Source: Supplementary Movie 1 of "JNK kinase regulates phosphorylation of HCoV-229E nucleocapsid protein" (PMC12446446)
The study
The authors use live imaging, immunofluorescence, immunoblotting and kinase inhibitors in cultured human cells to ask whether the stress-activated kinase JNK responds to coronavirus infection and whether the virus needs it.

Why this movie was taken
It follows JNK activity over time in living cells. Huh7 cells stably express JNK-KTR-Clover, a green fluorescent kinase translocation reporter. By design, the unphosphorylated reporter sits mainly in the nucleus; when JNK phosphorylates it, it moves to the cytoplasm, and it returns when dephosphorylated. Left panel: uninfected control cells. Right panel: cells inoculated with HCoV-229E (MOI 1). The display is greyscale and appears inverted, so darker should mean more reporter signal. Nuclei were also stained with Hoechst, but the frames appear to show only the reporter channel. Confocal imaging cytometer, 20x objective, one image every 30 min; the printed clock runs from 00:00 to 24:00 h. No scale bar is visible in the frames shown.

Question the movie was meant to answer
Does the location of the JNK reporter change over 24 h in cells given the virus compared with uninfected cells, and if so, when and in which cells?

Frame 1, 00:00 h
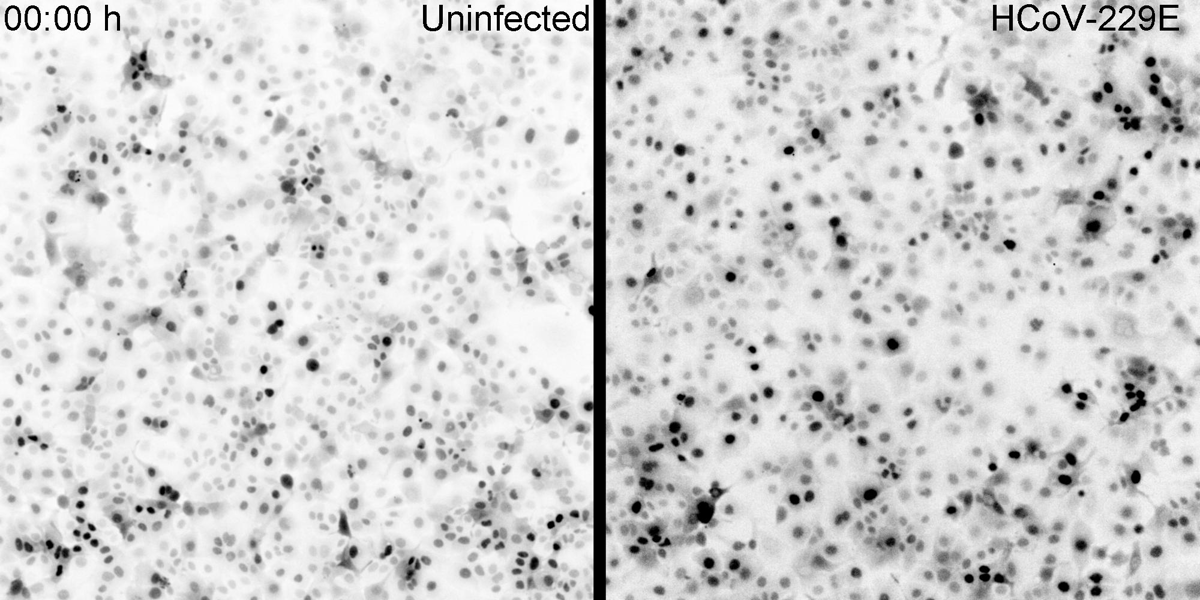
These Huh7 cells, a human hepatoma line, carry a reporter that turns JNK activity into location. In the JNK-KTR design, a JNK docking site brings the kinase to a sensor with nuclear import and export signals. Phosphorylation weakens import and favours export, while phosphatases reverse this, so the nucleus-to-cytoplasm balance tracks kinase against phosphatase activity within minutes to tens of minutes. JNK itself is switched on by MKK4 and MKK7 in response to stress, cytokines or, in other work, viral infection. HCoV-229E enters through aminopeptidase N and replicates in the cytoplasm, and the experiment asks whether and when that engages JNK.

At the start, JNK activity appears low in most cells of both populations: the reporter fills compact, oval nuclei, with only a faint haze in the surrounding cytoplasm. Nuclei differ greatly in intensity, which probably reflects unequal reporter expression, so location within each cell matters more than darkness. A few scattered cells in both panels, some angular or spindly, also have reporter in the cell body, suggesting basal stress signalling or, in the strongest expressers, reporter overload. Because the uninfected culture has such cells too, they cannot be credited to virus. No infection-specific response is evident yet, as expected before appreciable viral replication.

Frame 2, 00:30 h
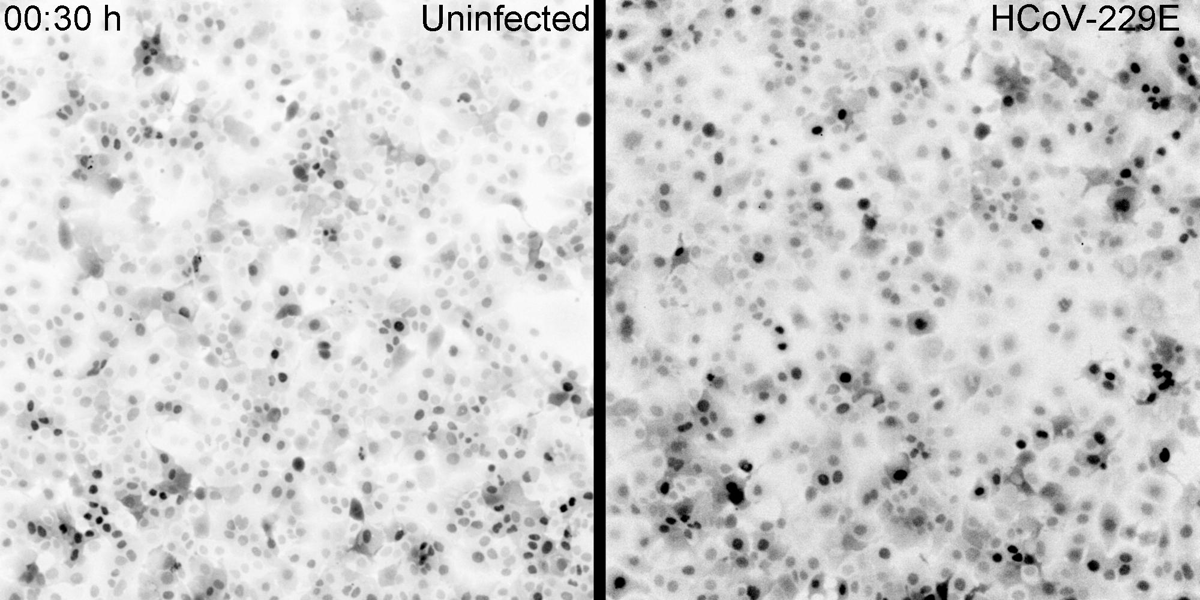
JNK activity probably rises modestly across much of both populations during this first half hour, by about the same amount in each, so the change cannot be credited to the virus. The typical reporter-filled nucleus drops from about three times its surroundings to a little over two in uninfected and inoculated cells alike. In the inoculated culture, several strongly expressing cells that had a dark nucleus and only a diffuse halo now show a grey, clearly bounded cell body, and uninfected cells show the same. That is the direction expected if phosphorylation favours export of the reporter.

A shared, rapid shift fits mild stress from medium change, handling, temperature or illumination, which can activate JNK through MKK4/7 within minutes. A slightly different focal plane could also make cell bodies more visible, so the rise is tentative. The response is uneven: many neighbours keep compact, reporter-filled nuclei, including a closely spaced dark pair in the inoculated culture. Entering virus might contribute, but nothing here separates it from the shared background.

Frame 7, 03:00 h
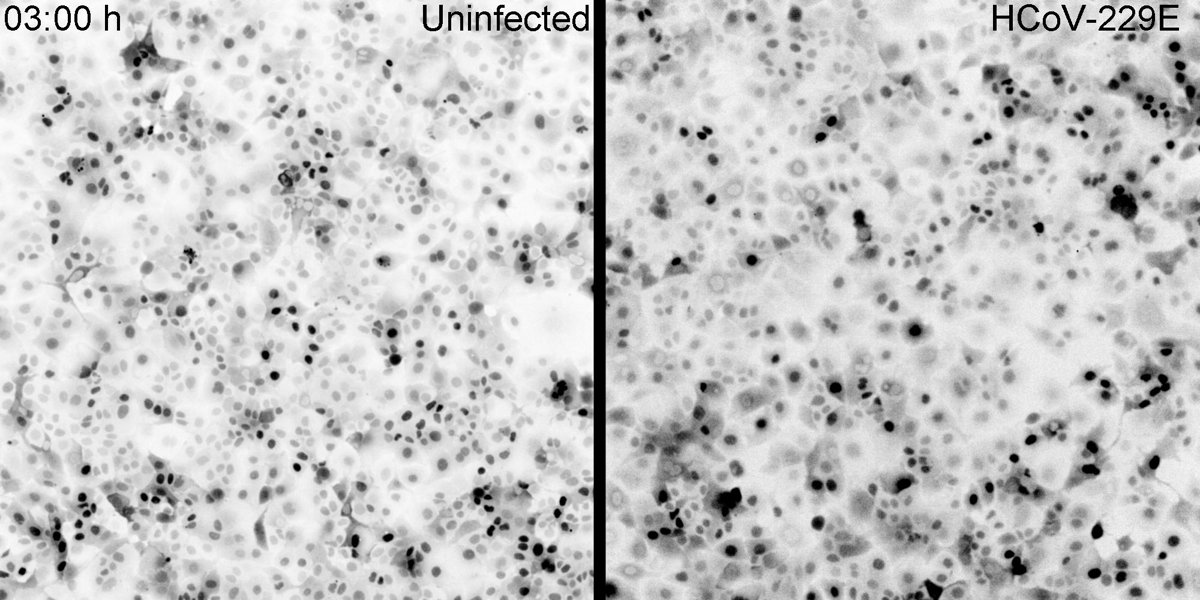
The early stress response now recedes in both cultures, so JNK activity is falling back rather than building in the inoculated cells. Nuclear reporter contrast is lowest around 00:30-01:00 h in the uninfected culture and 01:00-01:30 h in the inoculated one, then partly recovers in both by 03:00 h, as expected when phosphatases outlast a brief handling stress. A few large, flat, weakly expressing inoculated cells keep a pale nucleus ringed by darker cytoplasm through 03:00 h, which fits sustained reporter export better than focus flicker. Some uninfected cells, including a spindly one, look similar, so no virus effect can be claimed. The inoculated dip is slightly deeper and later; virus entry might contribute, but so might differences between the wells.

Cells in both cultures are also dividing. One strongly expressing cell in each rounds into a dense ball by 02:00 h, then opens into a lobed cluster that begins to resolve into separate dark nuclei; other uninfected cells spread reporter through the cell body and then split into pairs of dark nuclei. Mitosis fits this better than apoptosis. Nuclear envelope breakdown mixes the reporter with the cytoplasm, so cytoplasmic reporter in a rounding cell need not mean JNK signalling.

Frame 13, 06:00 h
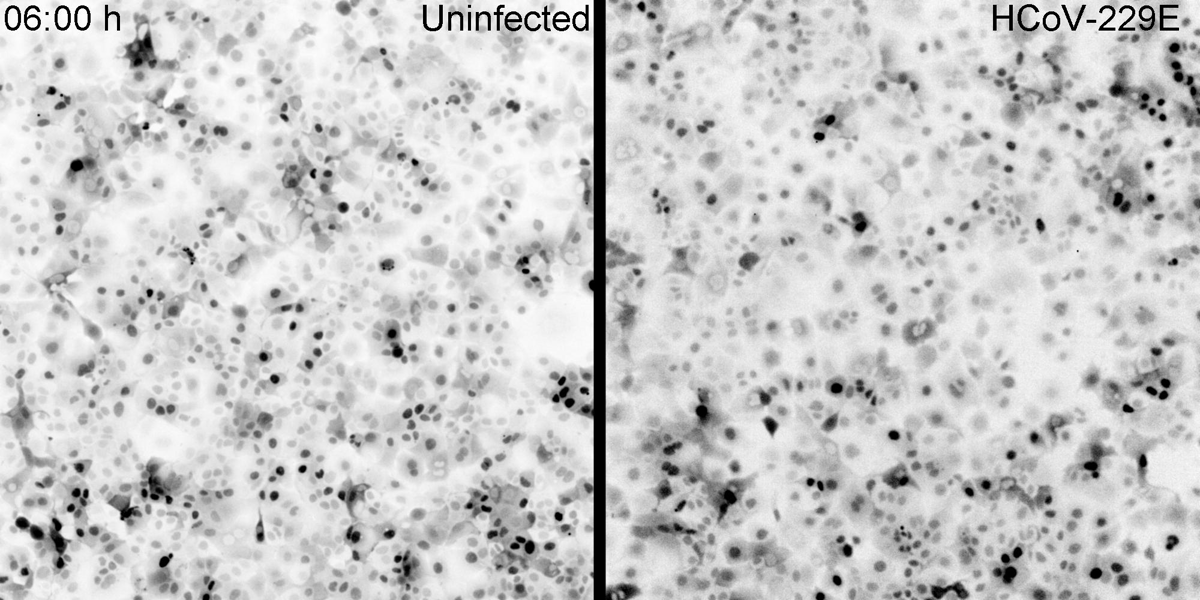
JNK activity stays low in most cells of both cultures, and the inoculated population shows no rise by 06:00 h: its nuclei hold about as much more reporter than their surroundings as at 03:00 h. A few large inoculated cells keep a pale nucleus within a darker ring, one of them since about 01:00 h, so their export is sustained but not spreading. It is the uninfected cells that begin to slip after about 04:30 h, gaining patches of grey cytoplasm as nuclear contrast falls, which argues for a culture or imaging stress unrelated to virus. By 6 h, coronavirus RNA synthesis is usually under way in other work, so entry and early replication have evidently not triggered widespread activation here.

Cell division continues to move the reporter. The lobed clusters in both cultures re-spread around several distinct, dark nuclei by 04:00-05:00 h, as expected when re-formed nuclei import the reporter again. One strongly expressing inoculated cell behaves differently: it rounds up at 04:30 h, then flattens around two pale nuclei, probably after mitosis without full separation. Reimport takes time, so its cytoplasmic reporter need not yet mean JNK signalling.

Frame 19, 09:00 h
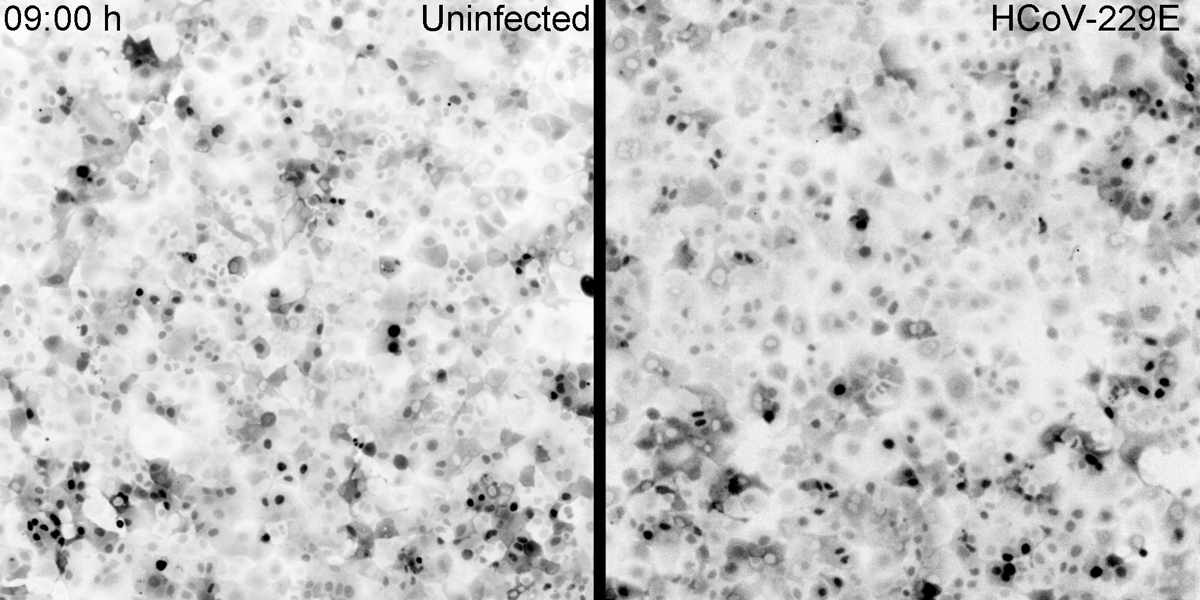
Reporter export builds in local groups of inoculated cells, but the uninfected culture changes just as much, so JNK activity is probably rising modestly in both and no virus effect stands out yet. Between 06:00 and 09:00 h the typical reporter-filled nucleus falls from about 2.3 to 1.9 times its surroundings in each culture, and uninfected fields also gain angular grey cells with pale nuclei. A shared stress from repeated illumination, dye or ageing medium would explain this; a slight focus change may add to it.

Within the inoculated culture the response is patchy. The lower-left cluster of strong expressers becomes a broad grey patch with several pale nuclei, while two neighbouring bar-shaped nuclei inside it keep their reporter. Near a persistently dark nucleus, small elongated nuclei lie in a pale-bodied cell beside grey neighbours and remain darker than their own cytoplasm, so they are not exporting. Viral protein production, which can stress the endoplasmic reticulum, could be feeding MKK7 or MKK4 in some cells. The crowded pale nuclei might also reflect early spike-driven fusion, which would share reporter between cells, but membranes are not resolved.

The inoculated cell with two pale nuclei stays that way through 09:00 h, whereas other divided cells refilled their nuclei within a few hours, so sustained export is now the likelier explanation.

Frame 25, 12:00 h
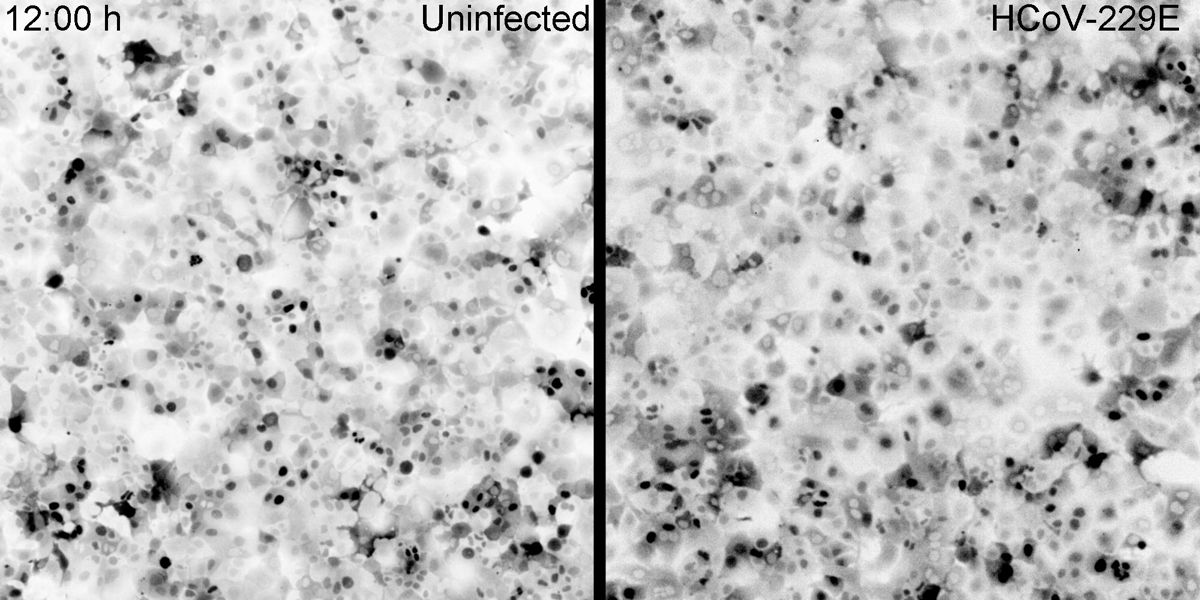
The two cultures only begin to part toward the end of this interval. Until about 11:00 h nuclear reporter contrast is equally reduced in both; by 12:00 h the uninfected culture has stopped declining while pale nuclei become slightly more common among inoculated cells. JNK activity is therefore probably starting to rise in a virus-dependent way, but the difference is still small. Around 10:30 h, a small inoculated group in a previously quiet area develops pale nuclei within darker cytoplasm and largely keeps that pattern through 12:00 h; further ringed nuclei appear above it and among strong expressers at the opposite edge. Nuclei and cytoplasm darken together across the inoculated culture at 11:00 h, probably a focus or intensity shift, so I rely on the nucleus-to-cytoplasm contrast.

Inoculated cells may also be starting to fuse: right of centre, a compact cluster of about six pale nuclei comes to share one faint cytoplasm by 10:30-12:00 h. Both changes fit accumulating viral RNA and proteins, including spike at the surface, but infection is not marked here. Many neighbours remain nuclear, which could reflect unequal infection or progress through it.

The inoculated cell with two pale nuclei contracts into an angular, darker body, possibly from stress or early injury.

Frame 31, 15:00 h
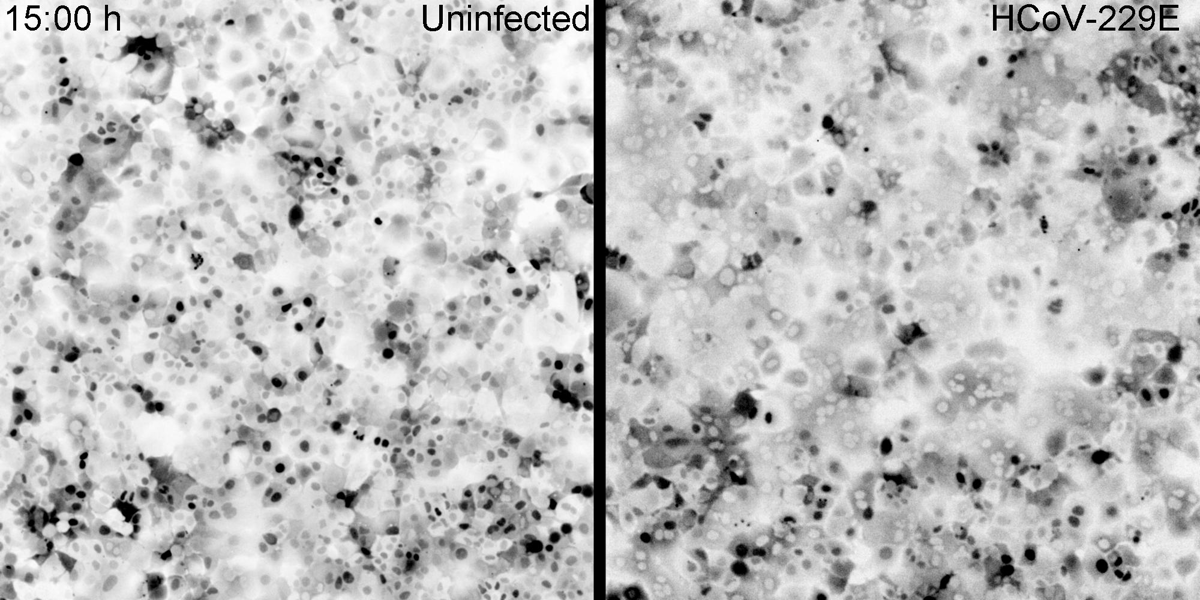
JNK activity now rises in many inoculated cells while uninfected cells move the other way, so the response has become virus-specific. Nuclear reporter contrast keeps falling in the inoculated culture and recovers in the uninfected one, apart from a few grey patches with pale nuclei. The change is clearest from 14:00 h: local groups merge into broad grey areas studded with pale nuclei, and by 15:00 h many weakly expressing cells show the same reversal. Overall intensity drifts, but this would not by itself invert nucleus-to-cytoplasm contrast.

The infected cells are probably also fusing. Right of centre, the cluster of pale nuclei grows into a sharply bounded grey sheet without visible partitions, and another sheet forms toward the upper right, as expected if spike at the surface joins neighbours. Fusion could spread reporter, active kinase and viral components together, so it may explain some of the expansion; cell borders remain unlabelled.

One strong expresser and its neighbours fade together between 12:30 and 14:00 h: its dark nucleus pales in steps as a grey strand containing several pale nuclei links them, which fits dilution by fusion, export, or both. A nearby cell disperses its nuclear reporter at 13:00 h and condenses into a dense body, still touched by the tip of that strand until 14:30 h; the strand has retracted by 15:00 h. Some nuclei stay reporter-filled, so the response remains uneven.

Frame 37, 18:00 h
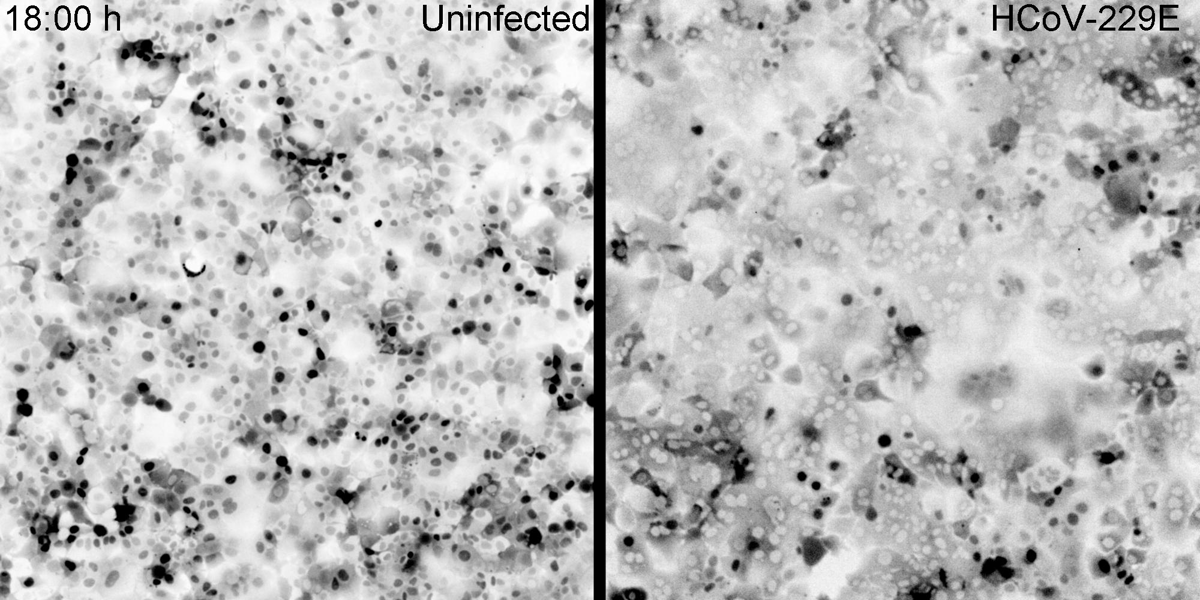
High JNK activity is now widespread in the inoculated culture and is reaching cells that had resisted. The steepest change comes between 15:00 and 16:30 h, and by 18:00 h pale nuclei in grey cytoplasm fill much of the monolayer: strongly reporter-filled nuclei are down to about a third of their starting number, against about three quarters in the uninfected culture, where nuclear contrast is still recovering. In the lower-left patch the last bar-shaped nuclei hold out until about 15:30 h, then give way to pale nuclei by 16:30 h, so their earlier resistance was a delay.

Fusion probably contributes. A dense strong expresser beside that patch opens at 16:00 h into a rounded body with pale nuclei, then fades into the surrounding sheet by 18:00 h, as if its reporter were diluted into shared cytoplasm; leakage from a dying cell could look similar.

Injury is also emerging. An opening appears in the sheet near the lower edge from about 15:30 h, the multinucleate sheet right of centre blurs after 17:00 h, perhaps contracting or lifting out of focus, and some cells become angular. Scattered dark nuclei persist, possibly uninfected or late-infected cells, or dying ones with condensed nuclei.

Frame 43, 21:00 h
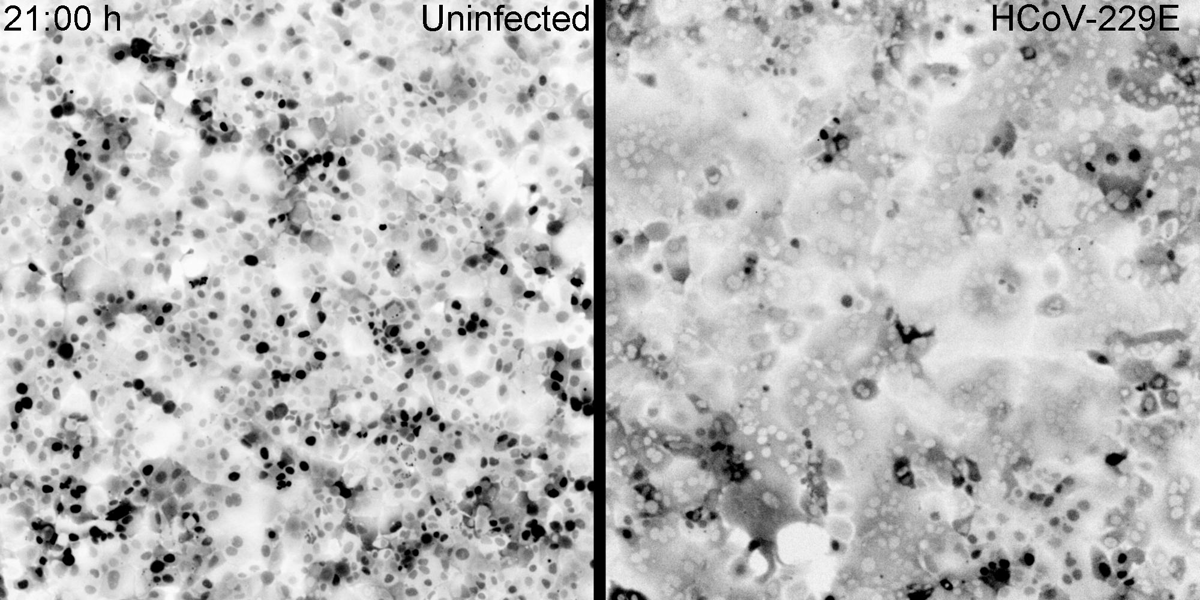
JNK reporter export is now sustained on a plateau across much of the inoculated culture, while uninfected nuclei still hold and slowly regain their reporter, so time in culture alone does not explain the reversal. The change is increasingly one of tissue architecture: pale nuclei crowd together in broad grey sheets, as expected if spike-driven fusion is building larger syncytia.

Near the lower gap, a compact, dense strong expresser opens at about 19:30 h and within an hour becomes a broad grey body continuous with a sheet holding pale nuclei, as if it had fused and shared its reporter. As the gap roughly doubles and rounds by 21:00 h, that body is drawn along its edge, suggesting cytoskeletal tension and failing adhesion. Nearby dark nuclei give way to ringed cells around 20:00 h, then to a string of small dense pieces, possibly blebs or apoptotic fragments. Prolonged JNK activity can promote apoptosis in other systems, but cause is not shown here.

The blurred sheet right of centre is replaced by thin, rounded grey domains with pale nuclei, so re-spreading or fusion now fits better than simple lifting off. Some dark nuclei persist, including a group of about three at the upper right.

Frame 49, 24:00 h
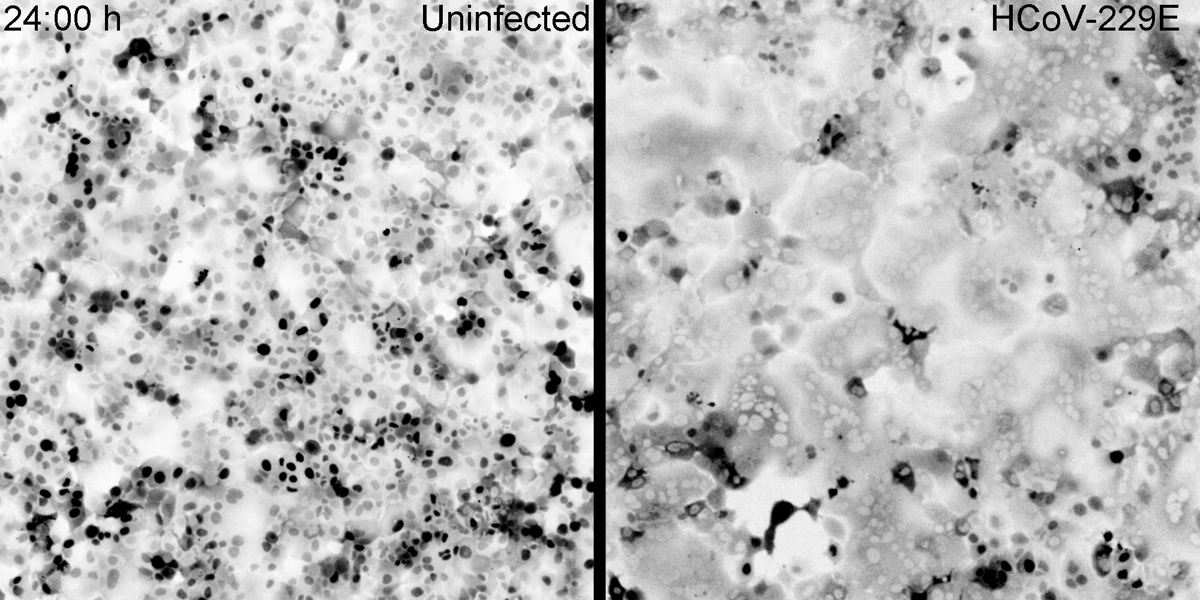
JNK reporter export persists to 24:00 h across much of the inoculated monolayer, while uninfected nuclei hold their reporter more strongly than at any time since the first hours. One syncytium, however, reverses. At the upper right edge about twenty crowded nuclei are still pale at 23:00 h and refill together by 24:00 h; their reporter signal roughly doubles while the total in that region barely changes, so the reporter is moved rather than newly made. Shared cytoplasm would explain the synchrony. Local loss of JNK activity is the simplest reading, but failing nuclear export in an injured syncytium could look the same.

Fused-looking sheets also fail mechanically. The strong expresser at the lower gap is left as a bridge when openings spread on both sides by 21:30 h. It thins into a branched strand, separates from the patch above by 23:30 h, and recoils into a dense club as the openings merge. Actomyosin tension outlasting adhesion would explain this. Contraction concentrates its reporter, so its darkness no longer reports JNK activity. Beside the patch above, pale nuclei bunch together, consistent with nuclei gathering in a syncytium, and another sheet at the upper left blurs from about 21:30 h, probably thickening or lifting. Small dense fragments by 24:00 h suggest apoptosis.

Other scattered nuclei have stayed dark throughout. The separation from uninfected cells, mostly after 11-12 h, favours replication or fusion stress over entry; whether JNK drives the damage is untested here.

